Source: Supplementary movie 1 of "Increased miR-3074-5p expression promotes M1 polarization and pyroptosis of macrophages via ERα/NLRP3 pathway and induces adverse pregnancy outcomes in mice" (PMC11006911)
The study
The authors ask how the microRNA miR-3074-5p and its possible target, estrogen receptor alpha, affect macrophages, and whether factors released by these macrophages act on trophoblast cells, using mice and human cell lines.

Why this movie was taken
It is one of four time-lapse movies of a human co-culture model. A spheroid of HTR-8/SVneo extravillous trophoblast cells expressing EGFP (green) sits on decidualized T-HESC endometrial stromal cells labelled with the membrane dye PKH26 (red). After 6 h of co-culture, conditioned medium from THP1-derived macrophages was added (50%); the macrophages had received negative control fragment, miR-3074-5p mimics, ERα siRNA or LPS. The caption does not say which; by the paper's order movie 1 is probably the negative control, but this is unsure. Live confocal imaging, shown as a tilted 3D view in a box; stated as 10 h at 1-h intervals, though the file has 15 frames, so the exact timing is unsure. No clock or scale bar is visible in the frames seen.

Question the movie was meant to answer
How do the green spheroid, the area it covers and the surrounding red cells behave over time in this medium?

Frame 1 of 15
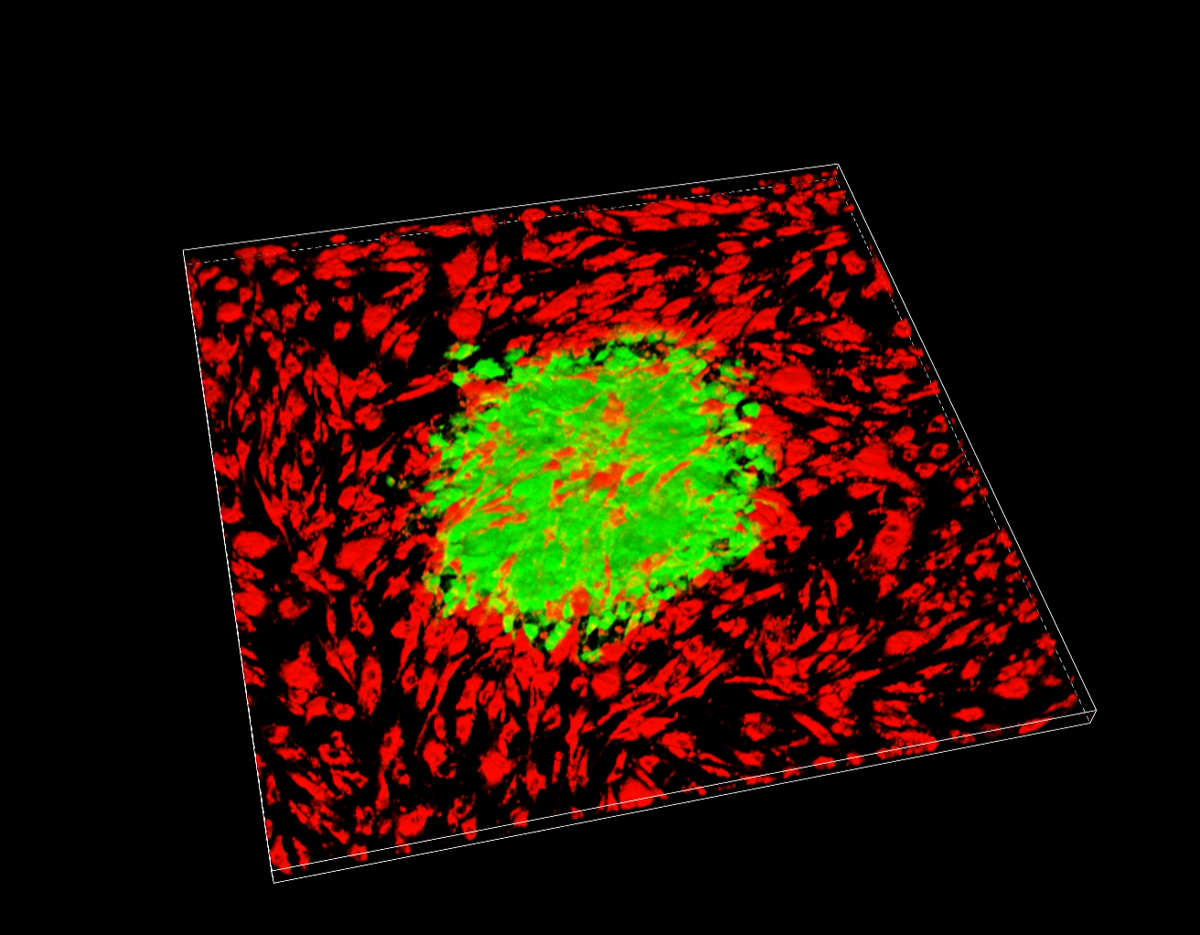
This culture models implantation, when extravillous trophoblasts leave the placenta and enter the decidua, the hormone-transformed uterine lining. Trophoblasts adhere to the stroma, spread, and work between its cells using protrusions and matrix-degrading proteases, while decidual cells can move aside, restrain them or be displaced. In the uterus, macrophage secretions help tune this process. The experiment asks whether factors in macrophage-conditioned medium, added after 6 h of co-culture, change how far the EGFP-expressing HTR-8/SVneo cells spread; which treatment the macrophages received is not certain here.

The spheroid has already attached and probably begun to flatten, since its cells form a broad, nearly continuous sheet within a shallow volume. At its edge the sheet breaks into separate, rounded trophoblasts and small clusters, suggesting that cells are loosening from their neighbours, though some may simply have been shed. PKH26-labelled stromal cells persist as slender strands across the trophoblast area, so the stroma has not been cleared; this projection cannot tell whether they lie above, below or between the trophoblasts. Around it, spindle-shaped and broader stromal cells form a layer with gaps, crowding along parts of the border, perhaps pushed outward or pulled toward the spheroid. One frame cannot show which.

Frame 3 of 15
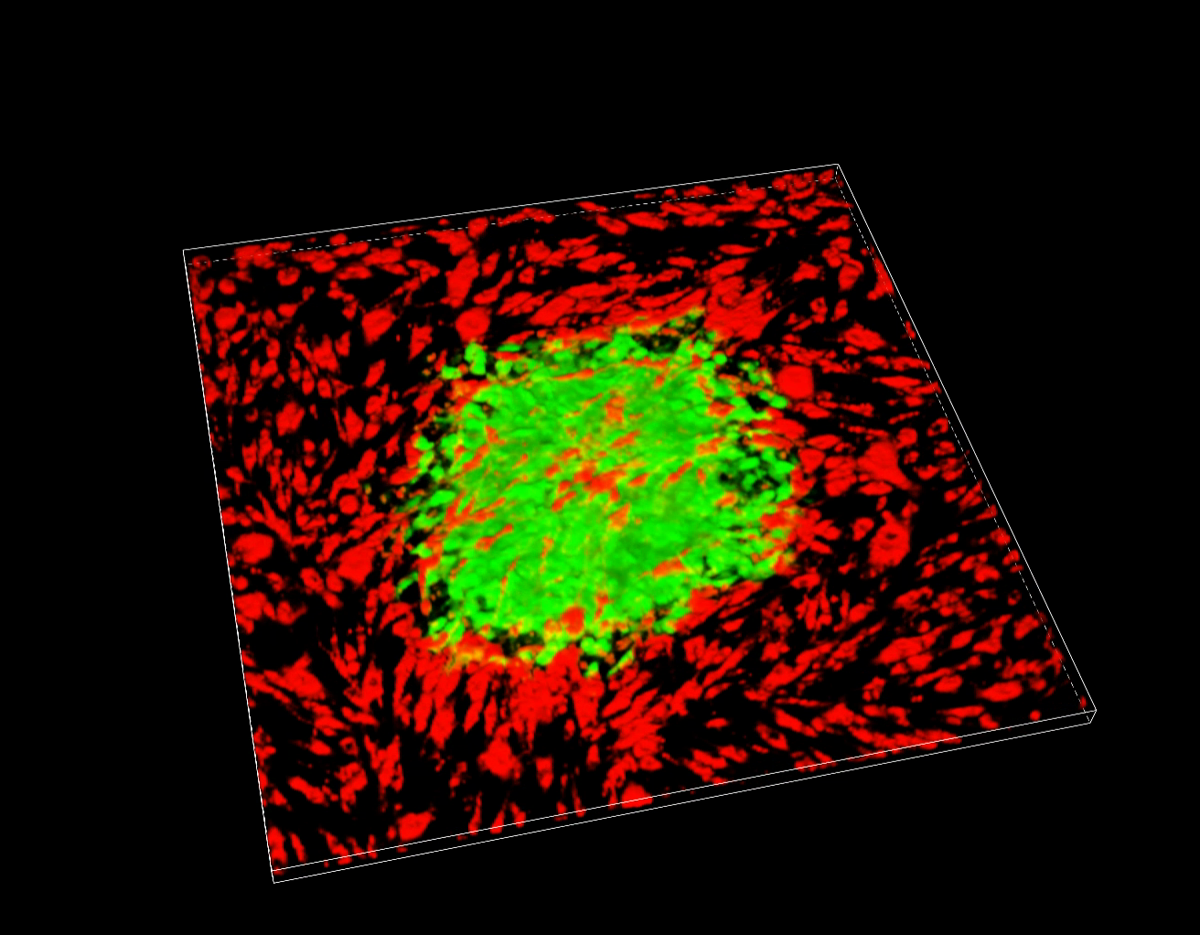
The trophoblast sheet is now spreading outward on all sides and covers about a fifth more ground. Separate cells and small clusters sit farther from the compact centre, most clearly on the flank, where dark gaps lie between them; this favours active dispersal over shedding. The dense core also enlarges, by about a quarter, so flattening of the spheroid probably adds to the spread. The core stays cohesive, as expected if rim cells gain traction on stroma or substrate while inner cells keep their contacts.

The stroma is giving way rather than being drawn in. Along the near border, stromal cells that already pointed end-on at the spheroid move outward by roughly half a rounded trophoblast's width per frame and bunch up against neighbours farther out that do not retreat. Stromal cells touching the flank also move outward, more slowly. This fits local pushing and crowding, though the cells may also crawl away by themselves. Trophoblast secretions attract stromal cells in migration chambers (PMC3549986), but no net inward movement appears at these borders. Several large cells outside the rim barely move, so the layer is not being pushed away wholesale. Stromal strands within the trophoblast area largely hold their positions, so spreading does not require clearing them. Without a parallel treatment, none of this can be credited to macrophage factors.

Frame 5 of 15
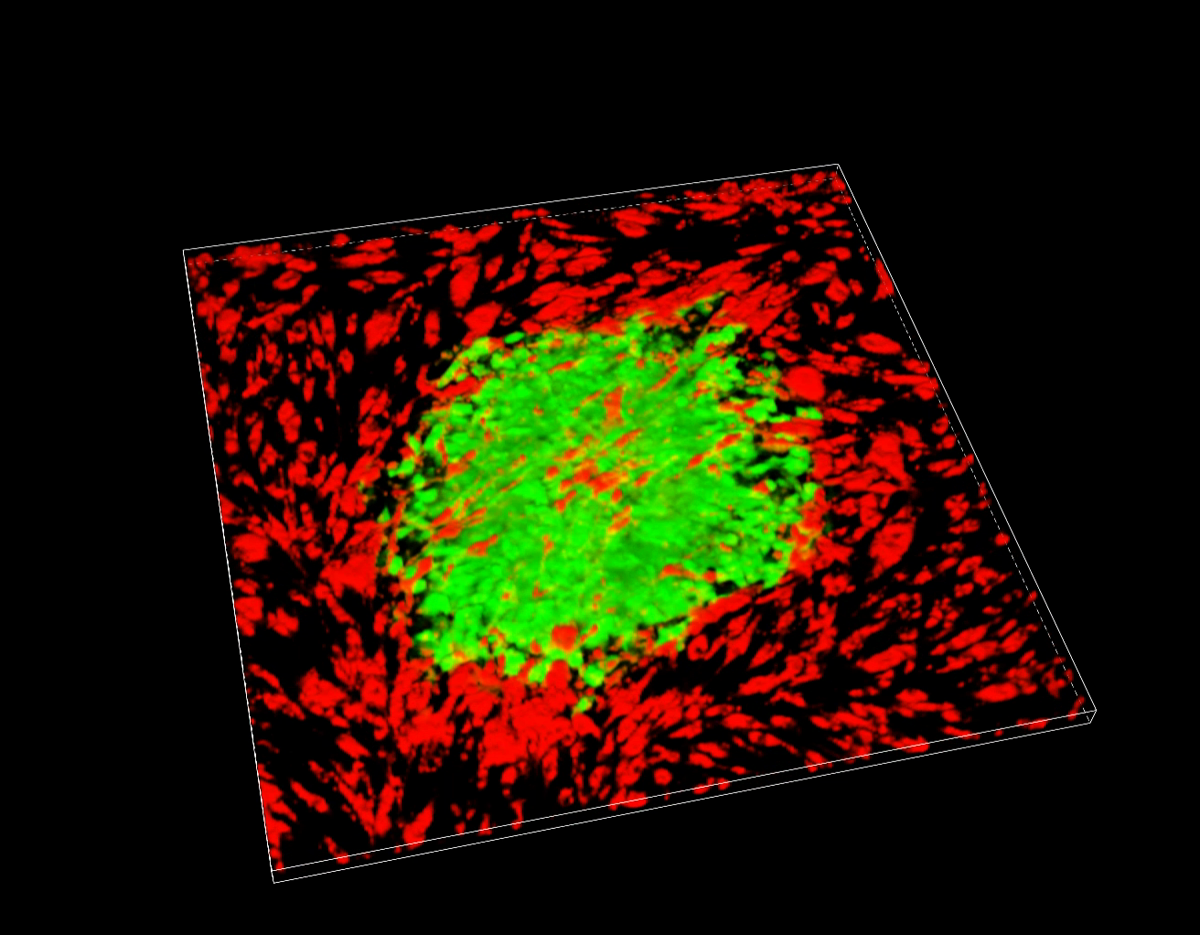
The trophoblast sheet keeps advancing, now more as a connected front than as scattered cells. Most sides gain a modest margin, and many gaps between rim cells and core are filled by EGFP-positive cells, so the dense part of the sheet grows faster than its outline, as if followers are spreading up behind the leaders. Cell flattening and continued settling of the spheroid could do the same; division is probably too slow to explain it. One small trophoblast fragment or cell lies beyond the near rim among stromal cells, so some separation continues.

At the near border, trophoblasts now occupy ground where stromal cells overlapped the rim, and the separate end-on spindles have merged into a denser mass whose outer edge sits farther from the spheroid. This supports outward displacement and crowding, though stromal contraction may add to the density. The same yielding occurs at the flank and at the corner between flank and far rim, where stromal cells beside the trophoblasts also move outward. Displacement still fades with distance: large stromal cells set back from the rim barely shift, and central stromal strands persist within the sheet.

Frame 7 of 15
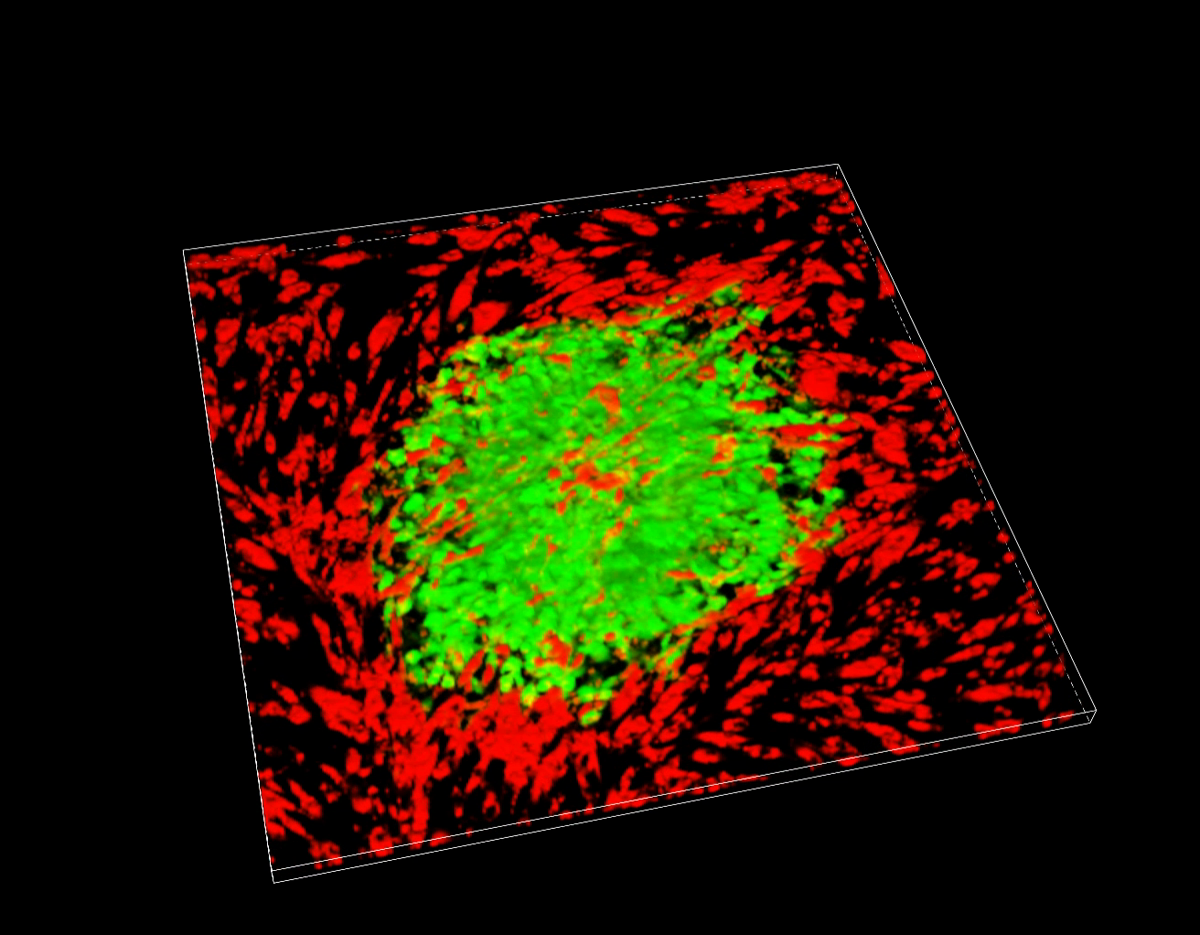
The trophoblast sheet is still widening, but its margin is loosening and mixing with stroma, so the connected front I described earlier was short-lived. Along the near border, rounded EGFP-positive cells separate from the core, and stromal cells occupy spaces between them. The small outlying trophoblast has become part of a short protruding cluster that edges outward. Because the stroma at this border is itself moving outward, these stromal cells are more likely being overtaken than moving in, which fits trophoblasts working through gaps as adhesions turn over; the projection cannot exclude simple overlap.

The near stromal mass keeps moving outward at nearly its earlier pace, and its smooth outer edge breaks into radial spikes, one extending far from the spheroid. Those spikes suggest crowded cells elongating or migrating away, rather than being only passively compressed. Displacement now reaches deeper into the stroma: a large cell set back from the flank, slow before, moves outward about twice as fast, joining the rim-side cells that have been yielding since the start. Central stromal strands still persist within the sheet, although PKH26 signal over the core has thinned.

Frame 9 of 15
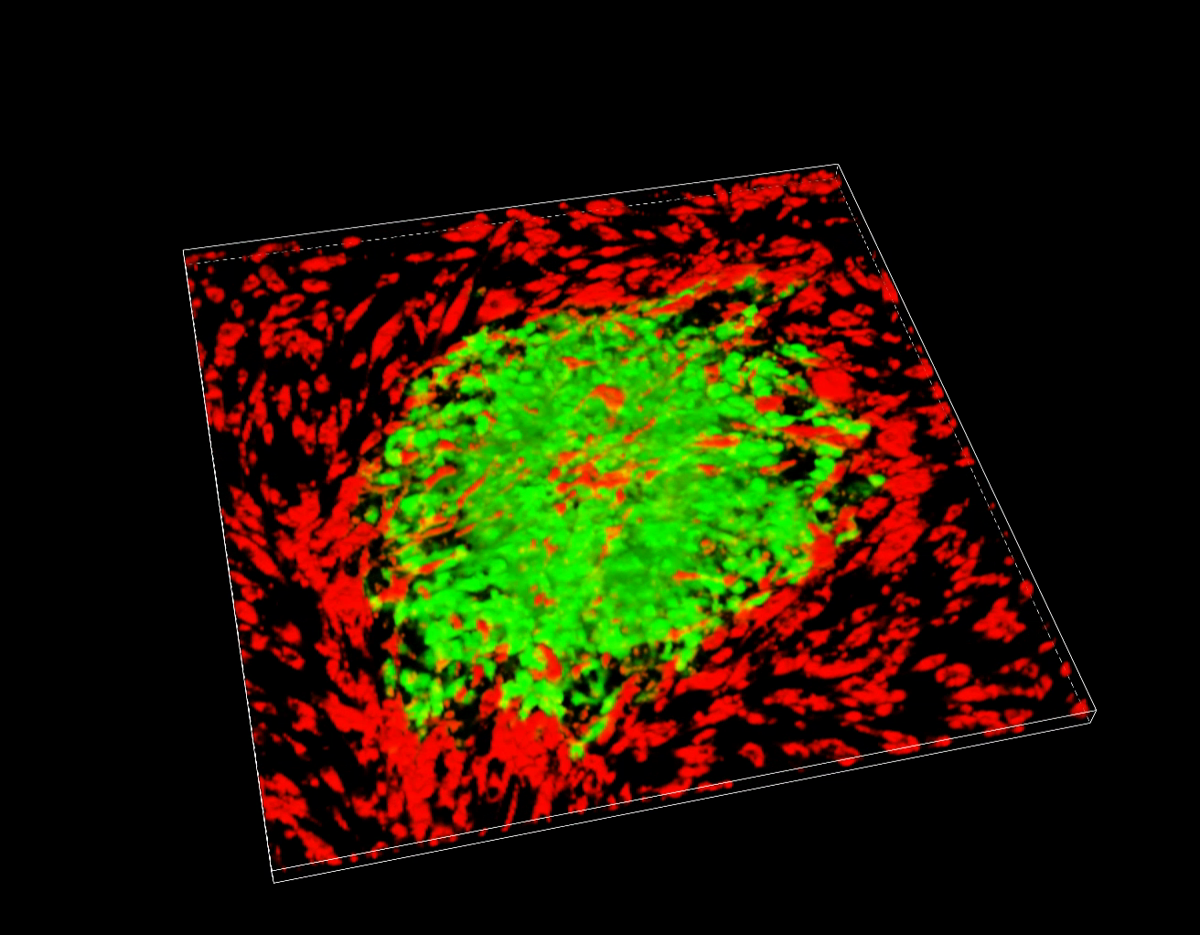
The trophoblasts now leave the core along different routes, and those routes tend to follow the local stroma. At the near border, the protruding cluster has lengthened into a narrow strand directed outward among radially arranged stromal cells. On the side flank, trophoblasts reach farther along both sides of an end-on stromal cell, and one rounded cell sits almost alone just ahead. At the far rim, where stromal cells lie parallel to the edge, trophoblasts instead form a thin line along them, with a gap opening behind. This suggests contact guidance, with trophoblasts crawling along stromal cells or their matrix, though advancing trophoblasts could also be what aligns the stroma.

Gaps widen just inside several rims, yet EGFP-positive area and outline both grow by about 9%, so spreading cells elsewhere still fill most of the new ground. On the side flank, stromal cells keep moving outward at a steady pace and gather into a denser band, consistent with continued displacement. Central stromal strands still persist, and the core stays cohesive.

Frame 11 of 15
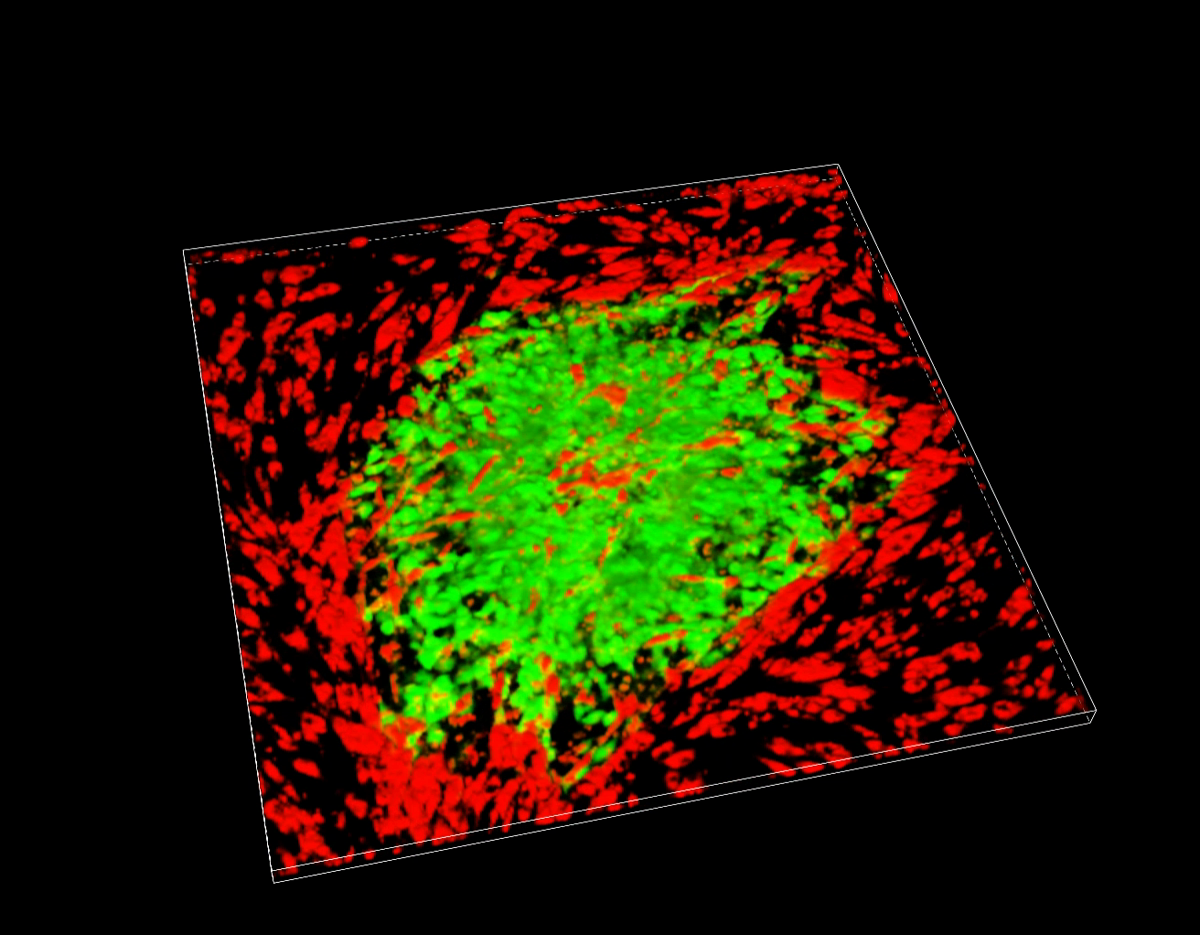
The trophoblasts keep dispersing while a stromal band condenses along the side border, between the near strand and the flank. Stromal cells there already lay parallel to the rim; they now pack into a continuous strip. Cells touching the trophoblasts are edged outward, while those farther out drift the opposite way, toward the near border, so the band seems squeezed from both sides. The trophoblast edge there is smooth and slow, but it slowed well before the band closed and advances no more slowly now. The band may help hold it, but it cannot be what first slowed it; parallel stroma, which was there from the start, is a better candidate.

Where stroma is end-on or loosely packed, trophoblasts still gain ground. The near strand lengthens outward while the gap behind it widens, and flank trophoblasts follow stromal cells that shift outward. The far-rim line persists along its parallel stromal cells, with the space behind still opening, which supports contact guidance.

The near stromal mass spreads outward and its radial spikes become less distinct, so they were probably transient. Gaps enlarge around rounded, PKH26-positive bodies just inside the side border, so cohesion is loosening farther in; whether those are dying cells, shed membrane or transferred dye is unclear. Central stromal strands persist.

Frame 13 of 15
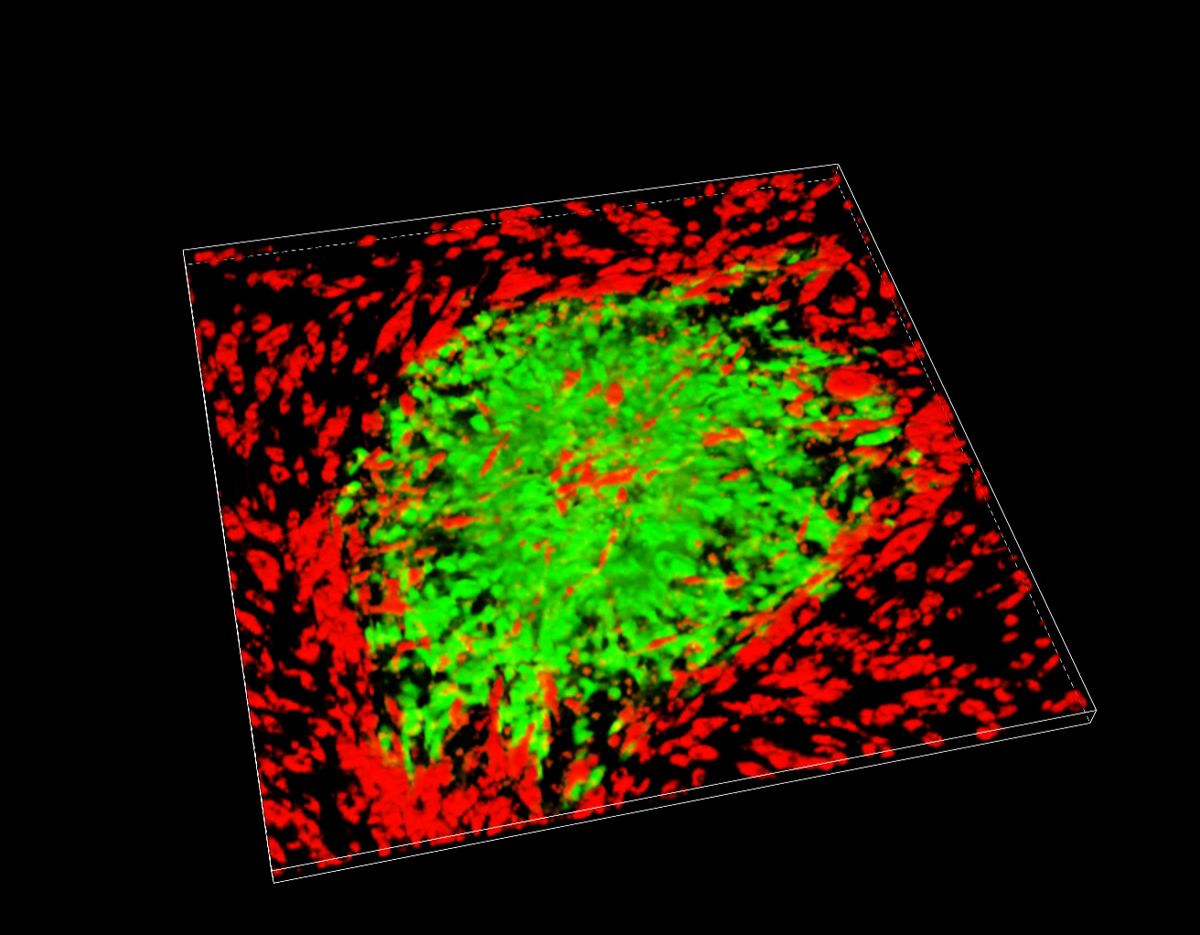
Trophoblasts at the invading edges are shifting from rounded cells to elongated, outward-pointing ones, as expected when cells polarize and pull themselves along neighbours or matrix. At the near border, rounded clusters have become tapered streaks between end-on stromal cells. The protruding strand has broken up, leaving its leading cluster almost isolated beyond the rim. Its cells probably lost contact with followers, though thin links could be too dim to see.

The side band is proving a leaky restraint. It shifts slightly outward and its outline becomes uneven, while slender trophoblasts lie along its inner edge and between its stromal cells. At one point EGFP signal first appears inside the band, and by this frame an elongated trophoblast lies on the band's outer face. This is the first crossing, probably by squeezing between stromal cells, although passage over or under them could look similar.

The far-rim line becomes fragmented, so that guided route is not a stable, continuous file. On the flank, a large stromal cell that had been angular becomes a smoother oval as trophoblasts close in around it, perhaps as it loses adhesion or prepares to divide. Central stromal strands persist within the still-cohesive core.

